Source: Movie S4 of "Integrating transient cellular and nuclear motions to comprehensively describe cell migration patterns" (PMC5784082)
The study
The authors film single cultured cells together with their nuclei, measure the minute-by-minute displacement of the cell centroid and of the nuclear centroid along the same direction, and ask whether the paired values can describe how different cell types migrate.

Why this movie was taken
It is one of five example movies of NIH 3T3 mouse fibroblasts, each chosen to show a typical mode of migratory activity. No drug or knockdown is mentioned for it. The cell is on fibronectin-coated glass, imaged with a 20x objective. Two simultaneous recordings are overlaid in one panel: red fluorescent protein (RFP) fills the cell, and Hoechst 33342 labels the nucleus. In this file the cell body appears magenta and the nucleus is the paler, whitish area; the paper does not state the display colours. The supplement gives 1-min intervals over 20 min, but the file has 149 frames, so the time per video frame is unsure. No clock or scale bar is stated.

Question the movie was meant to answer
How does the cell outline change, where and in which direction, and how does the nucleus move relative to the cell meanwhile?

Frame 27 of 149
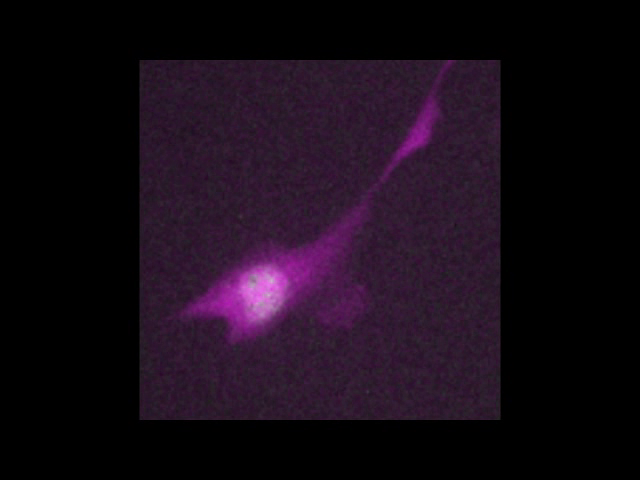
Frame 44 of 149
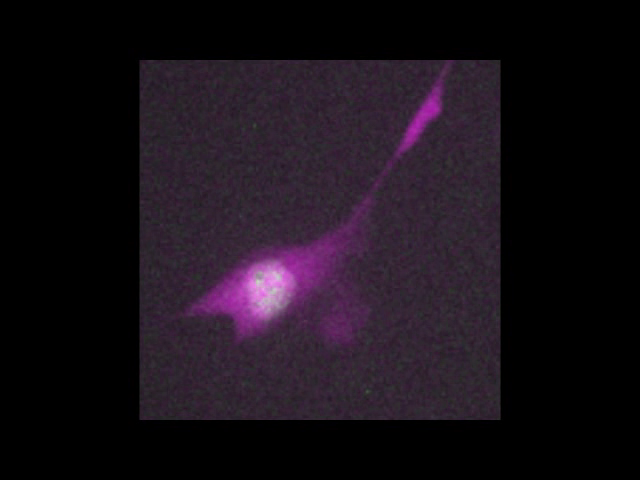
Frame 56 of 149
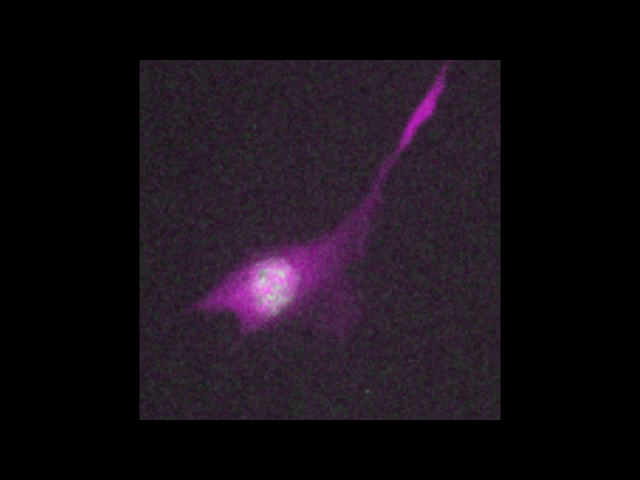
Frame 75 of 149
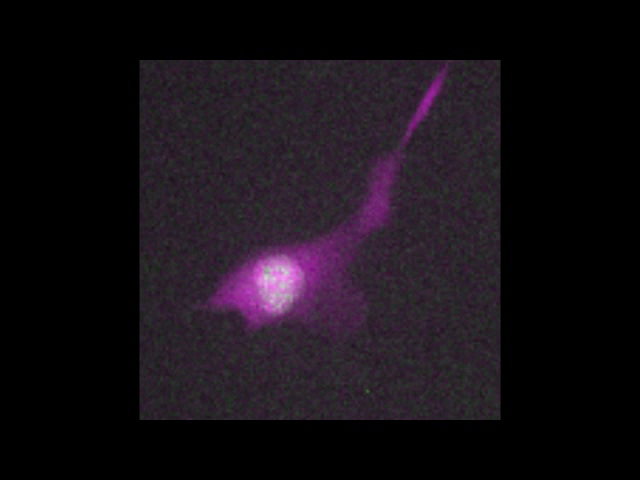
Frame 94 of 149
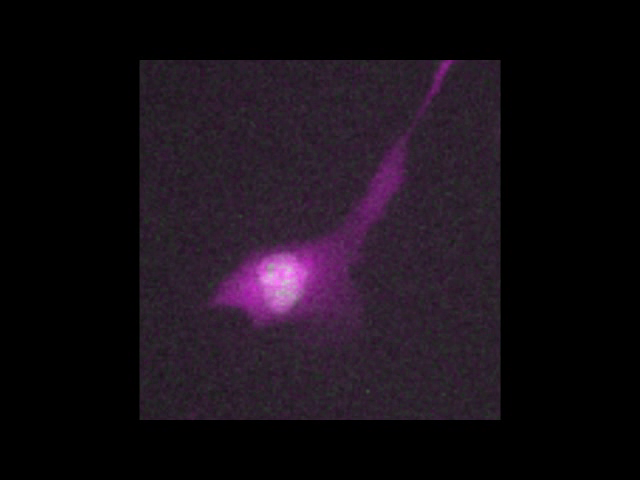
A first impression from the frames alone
Protrusive activity passes in order along one edge, from the fan to the process root and out along the process. Seen: the fan's outer part is fullest near frame 44 and fades by 51-56. A faint veil then widens the adjacent cone (51-56), the neck bulges (60-68), the bulges join (72-77), and the fullest part shifts outward (85-94). The notes treat fan and process as separate sites, but this order fits one protrusive zone passing along the edge and then running out the process. Established: excitable actin waves can travel laterally along cell edges, and actin waves run outward along neurites. Inference: the flank sheet and the process swelling may be successive phases of one wave, so side protrusion and process remodelling would not be independent modes. Only one full pass is seen, so chance succession of separate protrusions remains possible.

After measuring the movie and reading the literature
Process swelling moves outward; side sheet stays
In one fibroblast, one swelling on the long process has its widest point move outward from the process root, but the nearby side sheet stays in place and regrows, so the film does not show one protrusive wave passing from the sheet into the process.

Two tests that the claim most needs cannot be run here: a repeat in another cell of the same shape (0 available among 4 other movies), and an actin, Rac or PI3K signal. A third, continuity between fan and process, was run and came out against the claim.

The file is a blended movie of about 31-32 real images, so the interval in question holds about ten. The signals themselves are real: protrusions reach 20-50 grey levels against a control background of 1-3.

The process part of the reader's order partly holds. In this one cell, one swelling's widest point moves outward, from s=127 at frame 67 to s=183 at 93 and s=207 at 93-108, at three width thresholds except for one reversal at the lowest. I had first called this swelling stationary; better width measurements on the key images corrected that. Its start is less orderly: a distal bulge at s 175-191 reaches half-width at 60-64, before the segment nearer the cell at 66-70, and the two then merge. So the crest travels outward, but not as one clean front.

The fan part does not hold. The fan dims by 22% between frames 42 and 57 and then regrows beyond its first size. Its brightest patch moves away from the process. The cone begins as a separate pouch near frame 27, while the fan is still growing, and the notch between them stays dim until about frame 87. Of two process swellings, one was present in the first images with almost no fan. Of two usable cone maxima, only one was followed by a swelling. Against my reading, fan dimming coincides with cone filling, and widening spreads in order from cone to s=159 over frames 49-69. A link in this one pass is therefore unlikely, not excluded.

The source paper marks flank and process as both active in Fig. 1a, with an outward arrow on the process, but plots no sequence or wave; Fig. 2 and Fig. S1 do not show this cell.

Outward waves that widen thin processes are well known in neurons, and ruffles advance along fibroblastic cells on fibres. What is left is one similar swelling on one flat-plated fibroblast. Whether actin drives it or cytoplasm simply shifts is untested, because soluble RFP reports thickness. I score it as a low-interest case of a known kind, with the fan-to-process wave at 8%.

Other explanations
(1) One protrusive zone passing from fan to process, about 8%. For and against as above; the process half fits, the fan half does not. (2) For the process swelling alone, a neurite-like actin wave starting at the root, about 40% as its cause. For: ordered peak widths and earlier narrowing near the root. Against: the distal bulge at s 175-191 starts before s 151-167. (3) For the process swelling alone, two bulges that merge, with cytoplasm or volume shifting outward, about 50%. For: the half-rise order; RFP reports thickness, not actin. Against: the crest keeps moving after the merger. (4) Sideways swing of the process producing false edge motion. The midline shifted by up to about 11 px, which undermines separate left and right edge timing; width is unaffected by it and still gives the results above. (5) Blending, focus or display artefact, about 3%: blending smears times by about 5 frames; control background is flat over 44-94.

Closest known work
Nearest opened: PMC4805541 (passages). Actin waves in young neurons run from cell body to neurite tip at 2-3 um/min and widen the shaft, seen with a cytoplasmic volume marker. Same: a widening crest moving outward on a thin process. Differs: neurons, actin markers, many waves. PMC5741660 (opened, passages): growth cone-like waves emerge at the neurite base, on one or both sides of the shaft, 2-3 um/min. PMC7374753 (opened, passages): actin ruffles advance along elongated fibroblastic cells on fibres at 6.58 um/min, NIH 3T3 among the lines followed; it cites Guetta-Terrier 2015, which search did not return and I did not open. PMC3206032 (listing only): ventral F-actin waves in mouse embryonic fibroblasts. Left as new: at most one outward-moving swelling on the process of one NIH 3T3 cell on flat fibronectin, without a marker.

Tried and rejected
My first reading, that the swelling only grows and shrinks in place and its left edge runs inward, was withdrawn. The left/right half-rise and the mass centroid were affected by sideways motion of the process, by a window cut at s=215, and by one late outlier in peak time; width on key images shows an outward crest. The straight-line fit in a check (r=0.46, p=0.02) treats neighbouring positions as independent and is not used. Over the full range s 111-215, peak-order rho varies with measure (0.99, 0.64 and 0.23 for width thresholds 14, 20 and 10; 0.28 for mass), mainly because the end positions pick the cone's later rise or the older outer swelling; the order over s 127-183 is stable. Polar edge maps of all five movies were uninformative. No speed in um: pixel size is not stated.

